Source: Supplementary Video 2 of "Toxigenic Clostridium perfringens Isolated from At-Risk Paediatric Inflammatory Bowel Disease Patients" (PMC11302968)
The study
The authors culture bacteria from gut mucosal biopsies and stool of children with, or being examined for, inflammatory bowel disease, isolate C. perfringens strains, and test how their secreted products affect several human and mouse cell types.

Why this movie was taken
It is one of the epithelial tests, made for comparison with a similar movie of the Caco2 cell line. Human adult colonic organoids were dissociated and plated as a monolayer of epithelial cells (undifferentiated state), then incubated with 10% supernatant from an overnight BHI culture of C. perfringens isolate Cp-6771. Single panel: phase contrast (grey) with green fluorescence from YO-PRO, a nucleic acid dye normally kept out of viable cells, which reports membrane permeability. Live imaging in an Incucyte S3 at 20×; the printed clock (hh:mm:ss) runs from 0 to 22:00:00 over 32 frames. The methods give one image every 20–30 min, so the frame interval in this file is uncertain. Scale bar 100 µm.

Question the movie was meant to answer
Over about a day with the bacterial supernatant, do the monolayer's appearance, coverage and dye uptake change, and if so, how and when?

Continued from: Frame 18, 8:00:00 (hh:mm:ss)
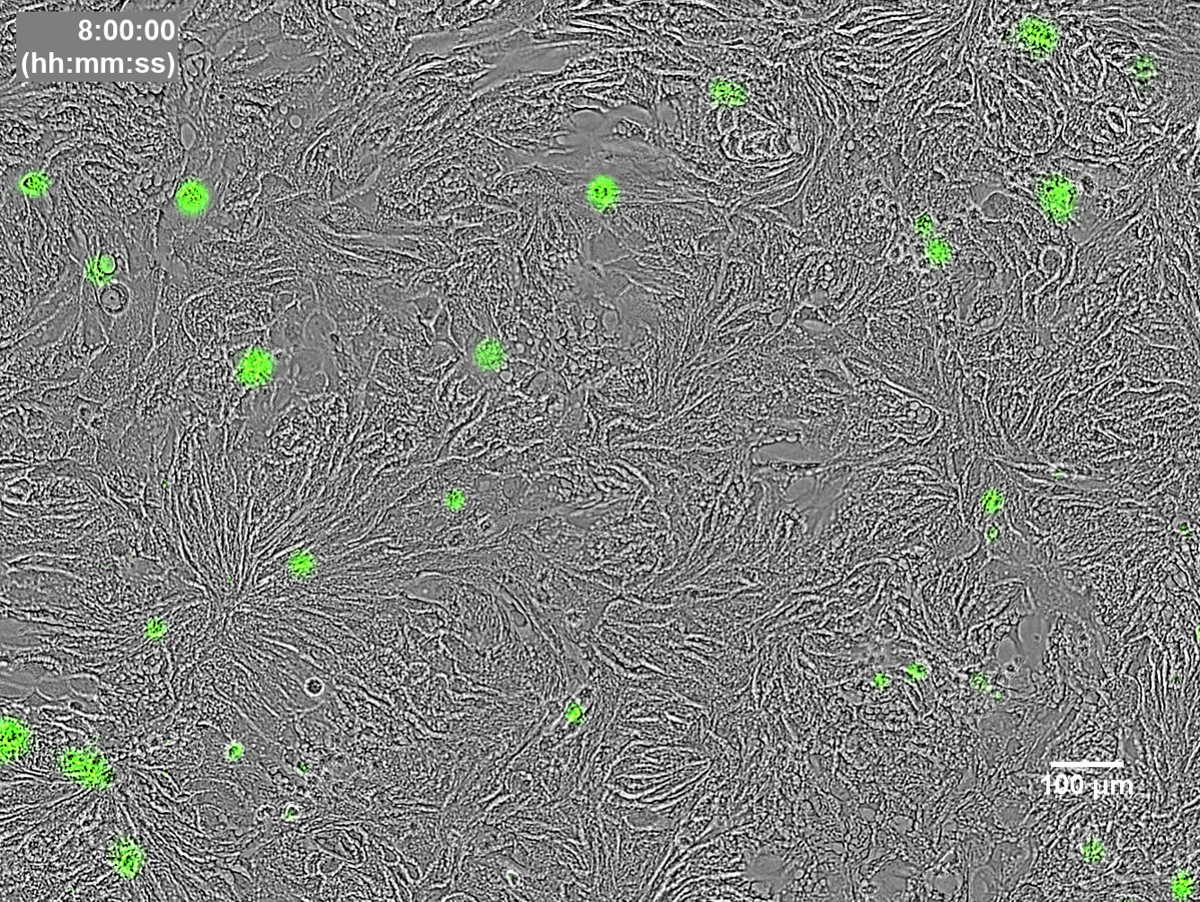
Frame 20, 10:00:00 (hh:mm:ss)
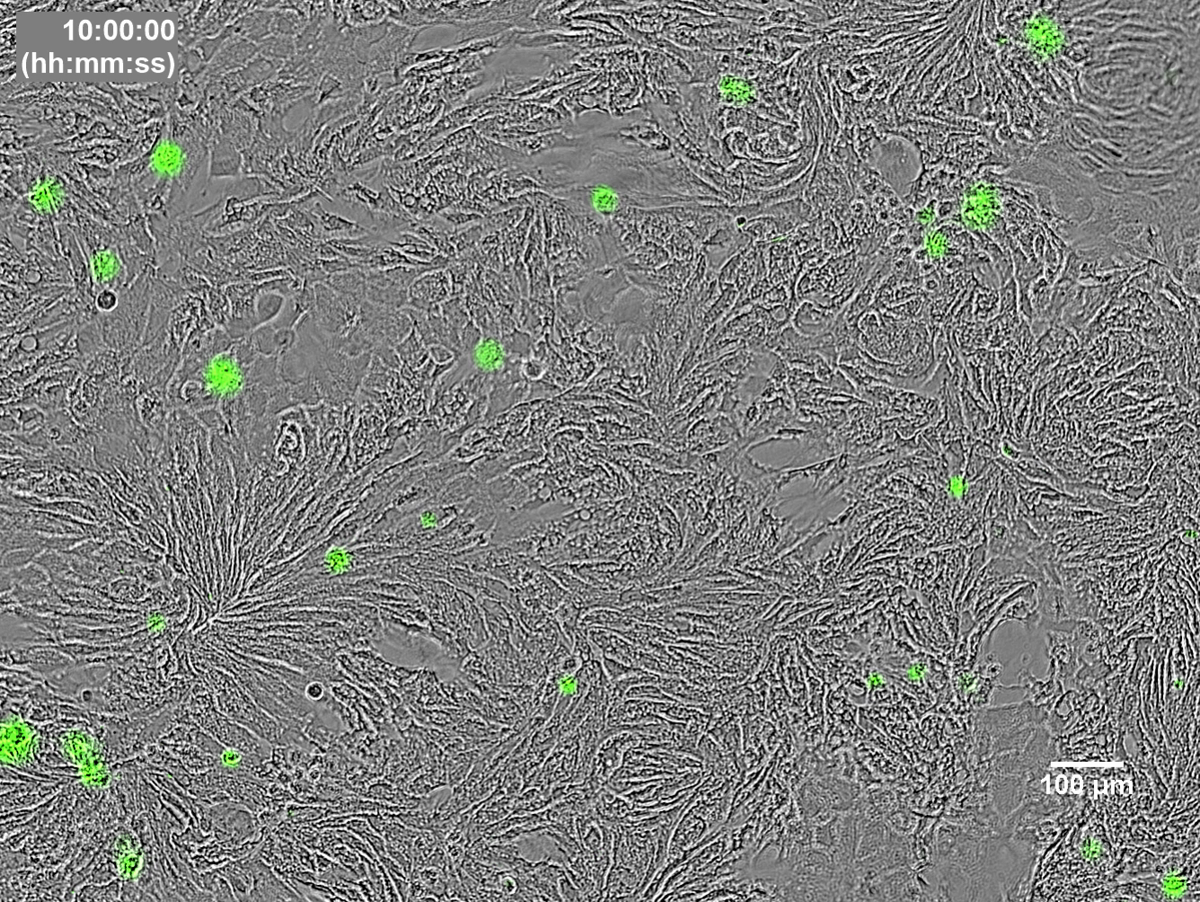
The left-centre star keeps organising the sheet at 10 h while most membranes stay intact. Its focus has tightened, with long cell bundles converging on it from above, as expected if actomyosin pull still passes through cell–cell junctions; the spokes below it are less ordered, so the pull is stronger on the upper side.

Smooth zones stand out at the upper left and upper centre, but texture has dropped across the upper half of the layer in the same frame while the lower left is unchanged. Much of this apparent thinning is therefore focus, and only zones that persist can be read as stretched cells.

The lower-right patch is smooth again, starting along its right side at 9 h. Its coming and going in single steps, and its blocky edges, mean that bare matrix cannot be claimed.

At the upper right, ridged tissue has given way since 9 h to blurred concentric ripples, and a dead body lying there has dimmed almost to nothing. The sheet may be lifting, but loss of focus explains both changes more simply.

YO-PRO still shows no field of newly labelled attached nuclei. Several bright bodies have shifted in different directions, as loose dead clumps would.

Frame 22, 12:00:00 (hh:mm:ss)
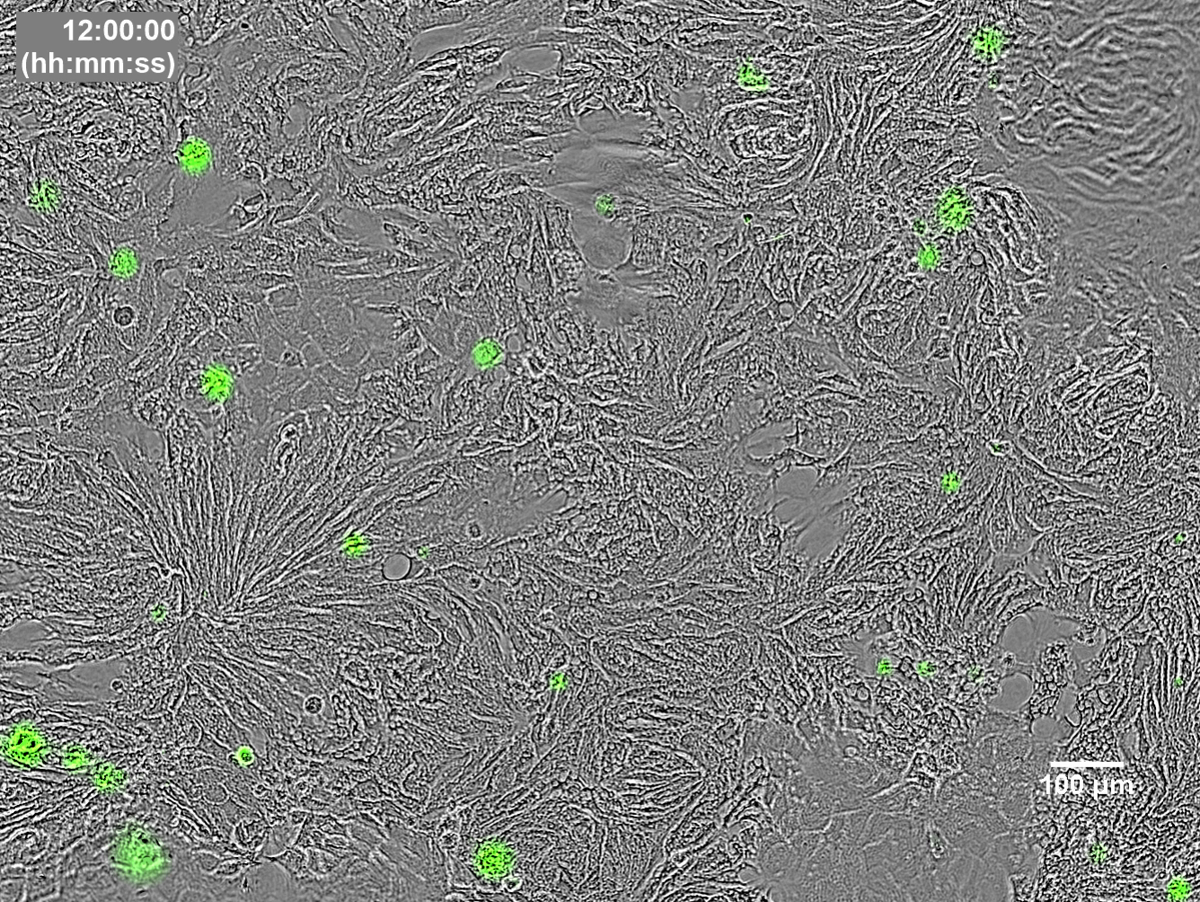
The sheet holds its tension pattern at 12 h, and living flat cells still appear to cover the largest smooth area. The left-centre star is as strongly aligned as at 10 h, and the bundles below its focus have become better ordered, so pull is now shared more evenly around it.

The lower-right patch has widened again, and polygonal cell outlines now show across much of it, which argues against bare matrix. These cells may have flattened, but this patch has already vanished and returned once with focus, so its width is a poor measure of coverage. At the upper right, the smooth, rippled zone has extended down the edge; lifting is possible, but a spreading loss of focus is the simpler reading.

Grainy, beaded texture is more noticeable across the ridged tissue, perhaps from rounding, blebbing or vacuoles, although focus affects this too.

YO-PRO still shows no wave of newly permeable cells. The bodies appearing at lower left by 11 h and bottom centre by 12 h are large and speckled, so they are probably drifting dead clumps. Inside the lower-right patch, a shrunken dark body, visible from 11 h, may be a cell in trouble, though it has hardly any dye.

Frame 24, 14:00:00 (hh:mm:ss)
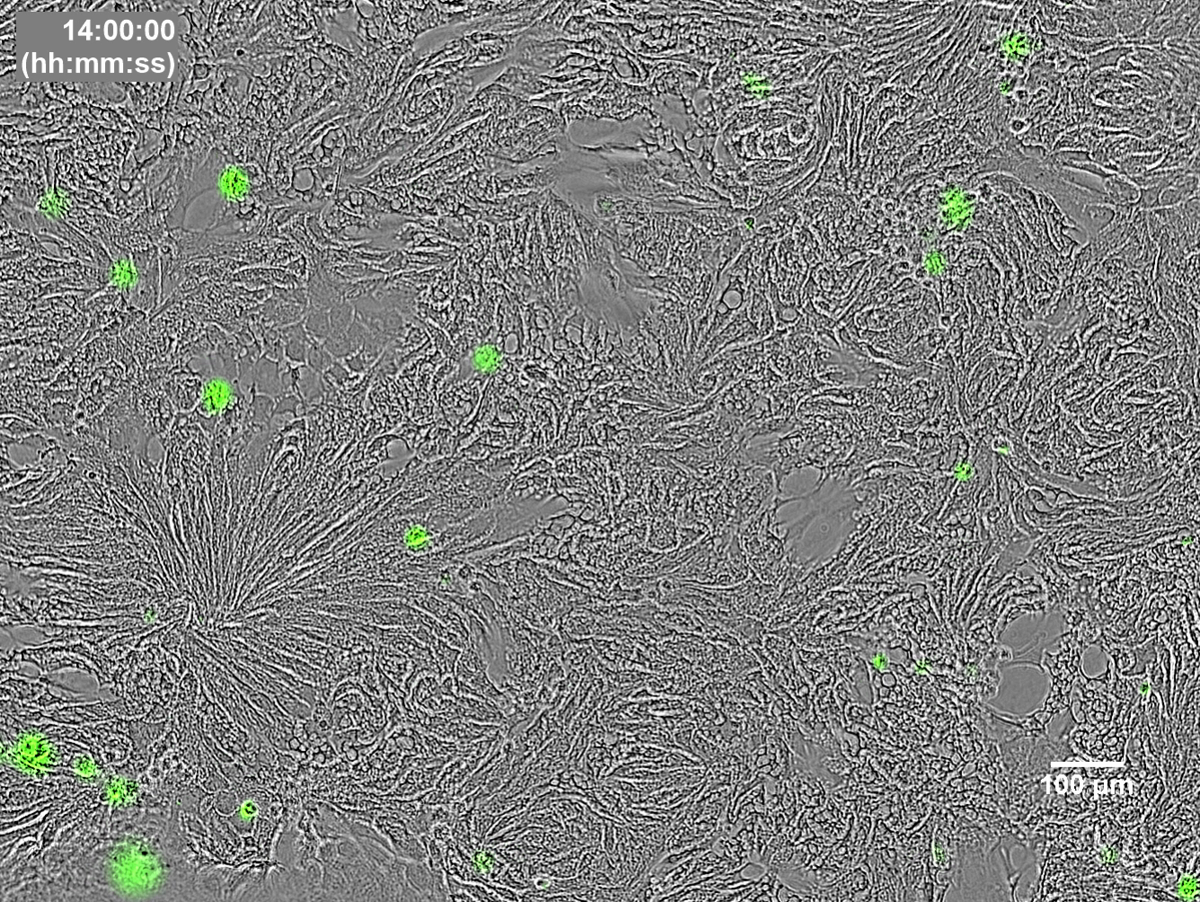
The sheet is still holding together and pulling on itself at 14 h, with no wave of permeable cells. The left-centre star now has a crisp focus with straight bundles below it as well as above, and its cells are at least as well aligned as at any earlier time, so contractile pull probably still passes through cell–cell junctions on all sides.

Ridged tissue has reappeared across the upper-right zone and over most of the lower-right patch, partly by 13 h and further by 14 h. Return in both places together, faster than cells here crawl, makes focus the main explanation, and sustained lifting at the upper right now looks unlikely.

Rounded, bubble-like profiles are more distinct across the ridged tissue. They may be vacuoles, blebs or rounded cells, suggesting growing stress, though sharper focus also exaggerates them.

One cell may be failing: the shrunken dark body in the lower-right layer has stayed in place and taken up a faint YO-PRO signal by 13 h. The large bottom-centre clump, by contrast, was reduced to a small remnant by 13 h, probably by detachment or break-up, while other clumps drifted.

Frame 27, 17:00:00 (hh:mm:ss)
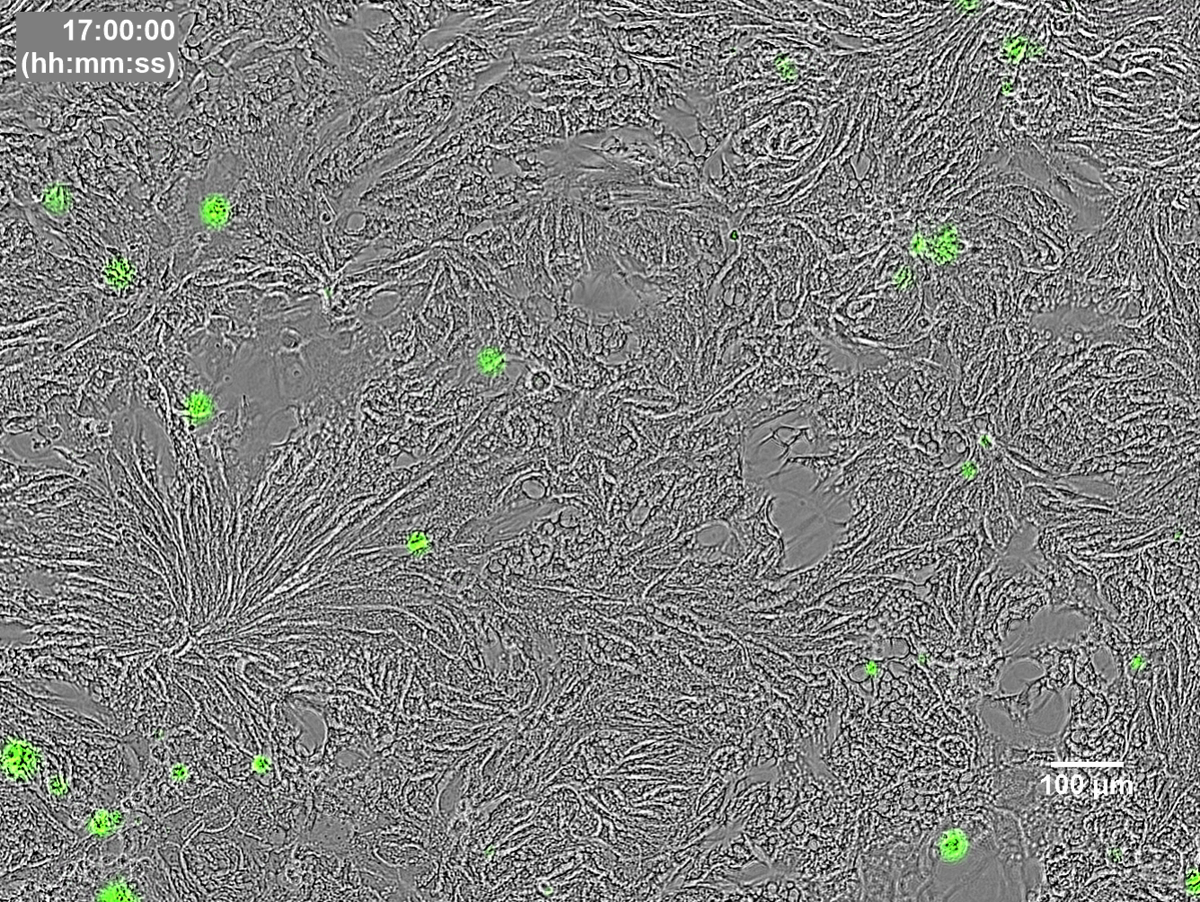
Tension in the sheet is becoming one-sided while nearly all its cells exclude YO-PRO. The left-centre star keeps its upper bundles, but the cells below its focus lost most of their radial order by 15 h and have not regained it at 17 h, when that area is sharp again; the focus has crept slightly toward that side. By 17 h cells above the star converge on a second, smaller point bordering a widened smooth patch. Actomyosin pull, passed through cell–cell junctions, is probably drawing crowded cells together and leaving thin cells between them.

Right of centre, the smooth patch has extended upward since 16 h, with branching strands crossing its new part. These may be edges of stretched cells or retraction fibres; a small bare gap is possible but unproven. At lower left, ridged tissue faded at 15 h, vanished into a broad smooth field at 16 h and was back by 17 h. Clumps there blurred too, so this was mostly defocus.

One attached cell has probably died. The shrunken, faintly labelled body in the lower-right layer has stayed within its own width while rounding up and filling with YO-PRO between 15 and 17 h, as expected when a cell loses its membrane barrier and is squeezed out of the sheet. No wave follows.

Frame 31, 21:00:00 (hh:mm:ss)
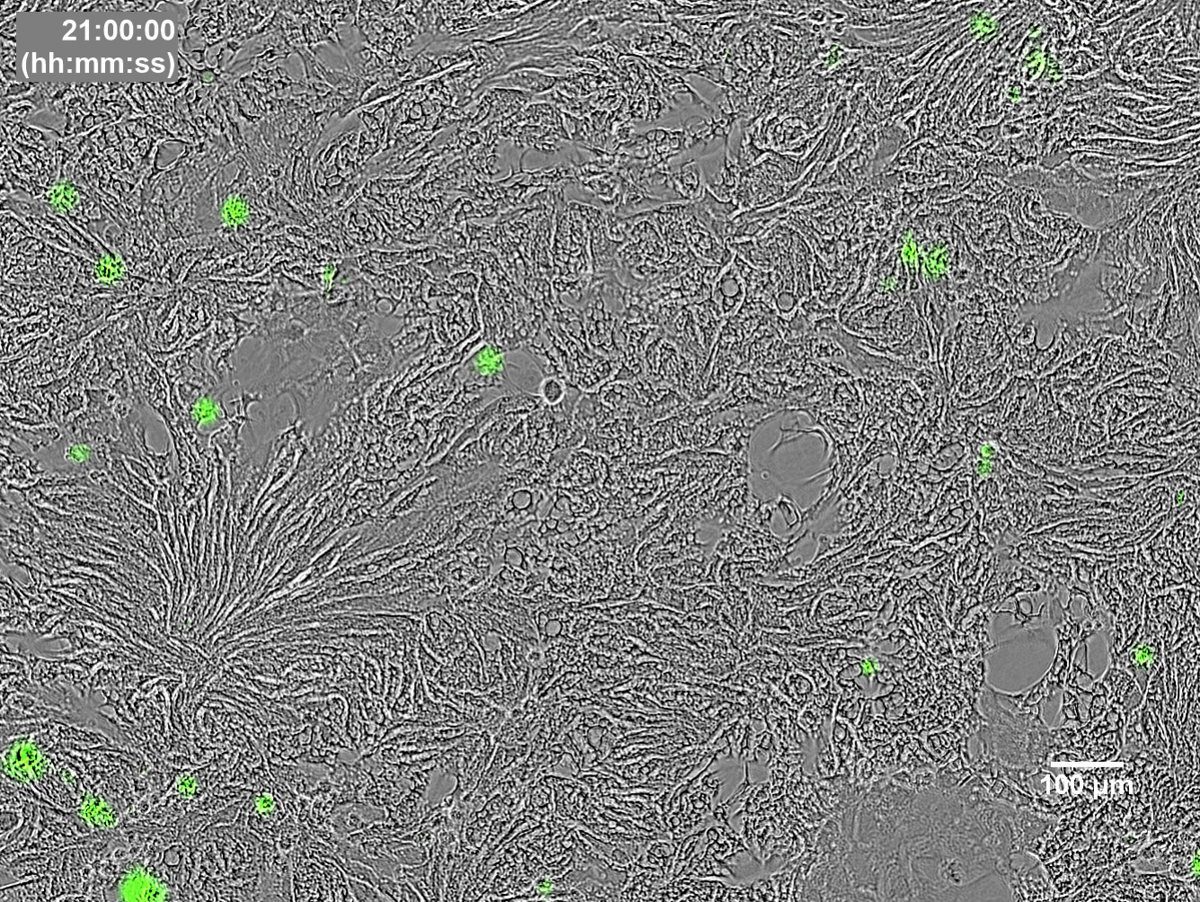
Over these four hours the star becomes fully one-sided, while almost all cells keep YO-PRO out. Its upper bundles stay as straight as before, but the cells below the focus have lost their remaining radial order, so contractile load probably now runs through the upper side alone.

Single cells are dying and being cleared. The rounded YO-PRO-positive cell at lower right was gone by 18 h, leaving a small dark remnant where it had stood, so it probably detached from the sheet. At the smaller focus, a narrow YO-PRO signal appears at 18 h and stays in place, probably a dying cell or debris squeezed where cells converge. Near the left edge, a phase-bright body with a trace of dye at 19 h becomes round by 20 h and more extensively labelled by 21 h, consistent with another cell dying and being extruded. Each loss is isolated, and the tissue around it stays continuous.

The flat area at lower right reappeared by 18 h in a single step, so focus probably contributes again, though it then persists. The two right-hand smooth areas now have taut, rounded borders. They may be stretched thin cells, large vacuoles or fluid-filled domes, or small gaps.

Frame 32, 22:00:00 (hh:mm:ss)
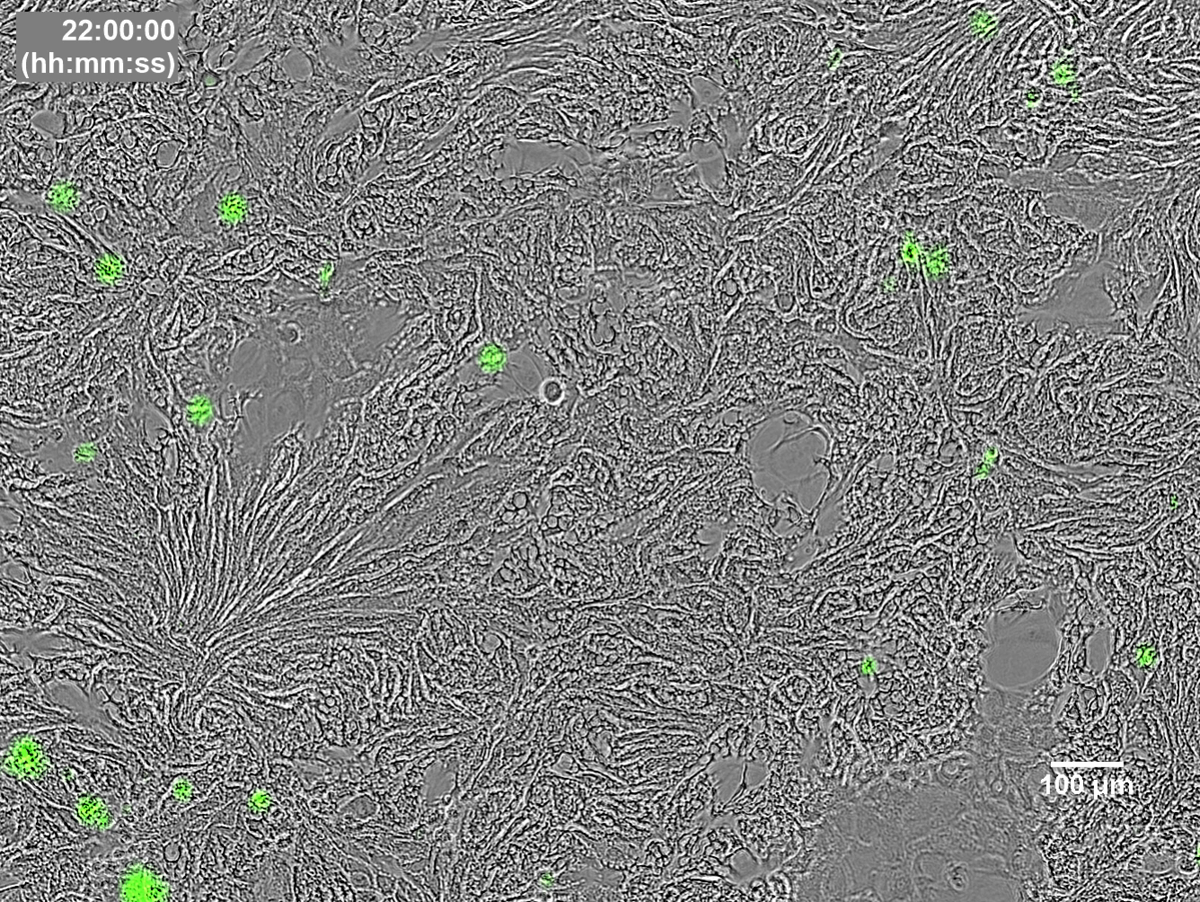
The monolayer ends the 22 h exposure still continuous and mechanically organised, without mass membrane failure. Little has changed since the previous frame: the left-centre star has hardly moved, its upper bundles stay straight and taut, and the cells below its focus curl into a small whorl. Contractile pull is therefore probably one-sided, as it has been since the lower spokes lost their order.

Smooth areas have widened modestly above the star, just below and left of its focus, and at the right, probably as neighbouring cells draw away. Fine curved outlines persist in the largest patches, so flat cells probably still cover them, although small gaps cannot be excluded.

YO-PRO gains no new field of nuclei. The narrow signal at the smaller focus persists, and so do the labelled nuclei of the two flat cells that failed in the first hours. Those remnants show that permeabilised nuclei in this layer can stay visible for most of a day, so the scarcity of such nuclei now is good evidence that few attached cells died. Without an untreated control, the remodelling cannot be assigned to the supernatant, and YO-PRO does not test leakage between cells.

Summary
Colonic epithelial cells hold a sheet together through junctions, matrix adhesion and actomyosin tension; YO-PRO enters only when a membrane fails. At time zero the sheet was confluent, and the dye mainly marked loose dead clumps left from plating. Its labelled area fell by more than a third by 2.5 h and to about a third of the start by 22 h. Two broad, flat cells probably lost membrane integrity between 1.5 and 2.5 h and collapsed; their neighbours covered the spaces, and their labelled nuclei were still visible at 22 h. Later deaths were single: a cell at lower right shrank, took up dye from 13 h, rounded and detached by 18 h, and one or two more followed by 21 h. From about 4.5 h, cells left of centre aligned into a star that was clear by 5.5 h and lasted to the end. Tissue moved toward it at first, and its lower spokes lost their order from 15 h, so it became one-sided. Smooth areas appeared and vanished faster than cells can crawl, so much of that was focus. Bubble-like profiles became more distinct by 14 h. Remodelling, not lysis, dominated.

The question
The movie answers this largely for membranes, partly for coverage. Dye uptake shows no wave, only a decline and a handful of single-cell deaths. The two early nuclei kept much of their signal for about 20 h, so a mass loss of attached cells would hardly have gone unseen. In the companion movie, the same kind of supernatant on Caco2 cells raised the labelled area from about 8% to 40% of the field by the second frame, and gaps were open by 1:40; here it never exceeded 3%. The organoid-derived cells are therefore far more resistant, for reasons the movie does not show. Appearance changes clearly, through the star and the more bubbly tissue. Coverage is largely kept: cell outlines in the smooth areas suggest flat cells, though small gaps cannot be excluded. Without a medium or BHI control on these cells, the remodelling cannot be assigned to the supernatant, and barrier leakage was not measured.

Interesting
1. The star may be a contractile node or a radial defect in the alignment of elongated cells; in other monolayers, cells often gather at such positive defects, by migration or by local division [PMC10372565]. Its persistence and early inward movement are seen; its mechanism is a guess. Phospho-myosin staining, laser cutting of the bundles and blebbistatin would test tension. EpCAM and vimentin staining would check whether the elongated cells are epithelial.

2. Some dead bodies at lower left lost YO-PRO while staying in place during the first half hour, yet the nuclei of the two flat cells kept theirs for about 20 h. If a nuclease in the supernatant erases the dye's target, it does not act equally on every dead cell; the early loss may just be leakage from old corpses. Adding supernatant to pre-killed, labelled cells, with and without heat treatment, and measuring LDH release would test this.

3. Bubble-like profiles became more distinct over many hours while membranes excluded the dye. Purified perfringolysin O made pig intestinal epithelial cells bubble within 15 min and release LDH [PMC11240805], so slow bubbling without dye entry looks unlike a rapid pore-forming attack. It may reflect vacuolation, tight packing or sublytic stress, and focus exaggerates it. A BHI control, a fluid-phase tracer, LAMP1 staining and confocal stacks would separate these.

